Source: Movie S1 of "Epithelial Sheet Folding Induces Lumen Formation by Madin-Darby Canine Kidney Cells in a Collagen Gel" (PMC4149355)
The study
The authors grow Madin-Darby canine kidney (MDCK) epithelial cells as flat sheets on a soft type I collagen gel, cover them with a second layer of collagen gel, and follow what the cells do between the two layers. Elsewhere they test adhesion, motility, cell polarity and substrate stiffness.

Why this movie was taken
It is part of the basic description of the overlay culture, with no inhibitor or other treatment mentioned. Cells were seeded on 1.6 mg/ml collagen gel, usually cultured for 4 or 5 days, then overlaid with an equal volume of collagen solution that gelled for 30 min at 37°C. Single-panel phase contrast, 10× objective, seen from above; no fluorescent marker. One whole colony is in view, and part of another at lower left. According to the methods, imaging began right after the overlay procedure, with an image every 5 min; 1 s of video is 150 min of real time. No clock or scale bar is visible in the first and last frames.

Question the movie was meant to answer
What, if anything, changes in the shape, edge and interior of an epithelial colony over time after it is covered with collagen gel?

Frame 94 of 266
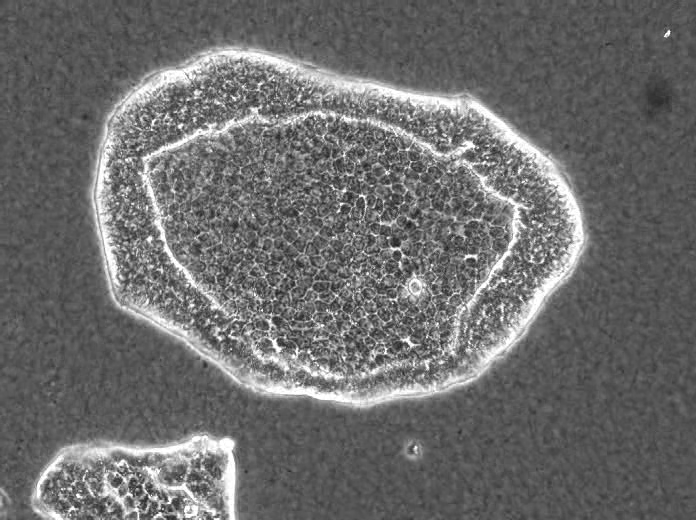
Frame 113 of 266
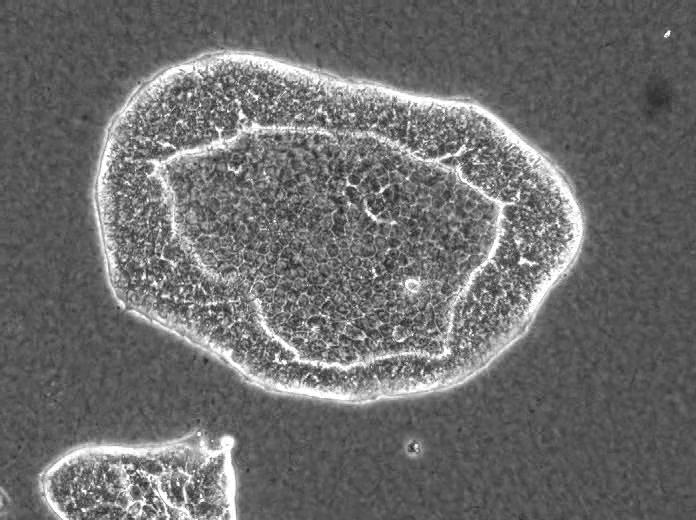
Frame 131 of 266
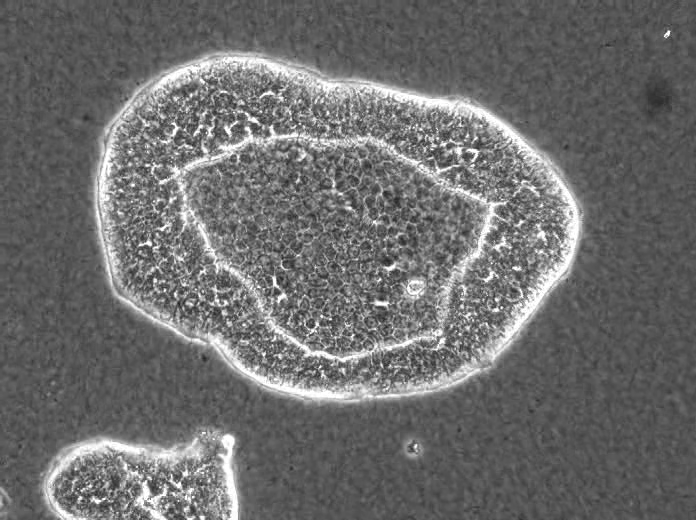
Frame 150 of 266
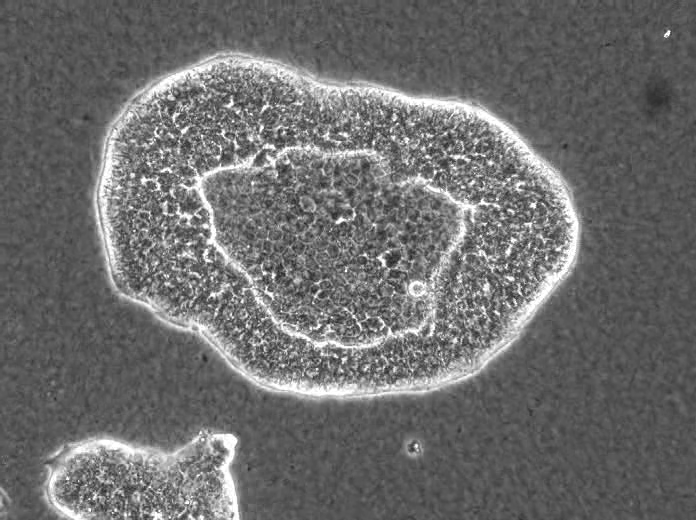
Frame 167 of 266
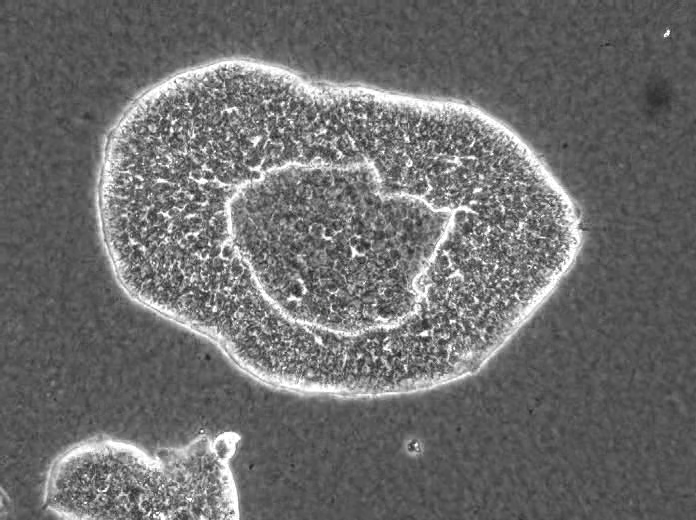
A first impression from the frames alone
Late-starting flanks catch up, so the opening closes near the colony's middle. Seen: the bottom front is patchy and late, and at frame 113 its band is only about half as wide as the top band. By frame 211 top and bottom bands are about equal. The left band, narrower than the right at 113, also overtakes it. The closing point lies close to the middle of the footprint despite the staggered starts. Inference: flank speeds are not independent. Candidates are tension shared along the front, drag that grows with band width, or a supply limit that slows flanks already far from the rim. Independent fronts at one common speed would have closed off-centre toward the late bottom side. The upper outer notch also narrows the top band a little, so part of the equalising is outer-edge movement.

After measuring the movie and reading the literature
Uneven closing front evens out; coupling not shown
In one gel-covered kidney cell colony the late bottom edge of an inward-folding front catches up with the top, but the near-central closing point is about where edges moving at one speed would meet anyway, so it does not show that the edges influence each other.

The tests that could show one flank influencing another, local ablation or myosin inhibition in many colonies, are not available. What follows is one colony measured in full and one cut sheet measured in part.

A colony of MDCK cells covered with collagen folds inward from its rim, and a bright inner front closes over it. The first reader saw a late bottom edge, yet a hole that closes near the middle, and inferred that flanks adjust to one another.

The top/bottom observation holds. At frame 113 the bottom band is 0.73 of the top, not half; by 211 they are equal. With the rim frozen the ratio still rises from 0.71 to 0.94, so outer-edge movement is only part. The left/right observation does not hold: the left is already wider at 113.

The inference used closing position as evidence. It claimed that fronts at one speed would close off-centre. Computed from the uneven frame-94 opening, one common speed closes at (350,246), against (350-351, 240-245) observed. A 14-px lead shifts the meeting point only about 7 px. Closing position therefore says little about coupling.

Equal speed is not a full account. Started at frame 80 it misses by about 11 px, and by frame 211 its overlap with the real opening is 0.60 to 0.73, depending on start. The bottom first lags the prediction and then recovers. Simple shrinkage toward the centroid fits about as well until frame 185. Holding the early local speeds fails badly. So speeds change, and after frame 150 the bottom is 10-30% faster than the top in 4 of 4 windows, while every flank accelerates.

The cause is untested. Drag by band width is unlikely, because speed correlates positively with width in 8 of 8 windows. A contractile ring remains possible: Fig. S9B shows PP-MRLC along the leading edge. Curvature effects known from flat gaps (PMC4510701) or local variation would also do.

In the L-shaped sheet, the upright bar closes 18.5-25 px from its midline, toward the late side, in 6 of 6 rows. The first reader named that outcome as refuting. Its horizontal arm closes within 7.5 px of the midline in 6 of 6 columns. Only half of the L traces were good enough for speeds.

The paper reports an averaged, constant velocity and draws uneven fronts without comparing flanks. The late rise in local speed departs mildly from that wording in this one colony.

Overall: a real, modest evening-out of one flank, an inference its own null does not support, and low interest.

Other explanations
1. Shared tension or a contractile ring as a contributor (about 25%). For: common late acceleration; perimeter speed spread falls from 0.49 to 0.22-0.23 (though the patchy early front inflates the first value); bottom speed-up; PP-MRLC along the leading edge (Fig. S9B). Against: closure position does not need it, and the L upright bar is not centred.
2. Drag growing with band width, or supply limit (about 5%). Against: r between speed and band width is +0.03 to +0.38 in 8 of 8 windows, and speed rises as bands widen. Supply was not measured.
3. Outer-edge movement alone (under 5%). Against: with the rim frozen the ratio still rises from 0.71 to 0.94.
4. Tracing or drift artefact (under 5%). Against: overlays and kymographs agree. The bottom front before about frame 95 is patchy and least certain.

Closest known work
Nearest opened: PMC4510701 (passages; gap geometry and epithelial closure). Same: edge speed varies with local curvature, and protruding regions wait until neighbours draw level. Differs: flat monolayer gaps, not a sheet folding between gels. Left as new: only the flank-by-flank description of one folding colony.
PMC4149355 (opened): the source; same colony and inward closure, no flank comparison.
PMC8126771 (passages): mouse hindbrain neuropore; asymmetric closure from geometry, largely independent closing points. Differs: embryo, zippering.
PMC4831833 (abstract only): MDCK edge speed depends on confining geometry; outward spreading.

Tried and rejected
First automatic trace lost the right flank, replaced in a check. Constant early local speeds rejected. Drag by band width rejected on sign. Shrink-to-centroid run on request: not clearly worse until frame 200. L tracking: 6 of 12 lines (rows 140, 160, 240; columns 370, 385, 445) visibly left the front and their speed predictions were discarded, but closure offsets, which need only the final line and the edges, were kept for all 12. The L horizontal arm closes -7.5 to +2.5 px from its midline in 6 of 6 columns, so near-central closure does occur there.

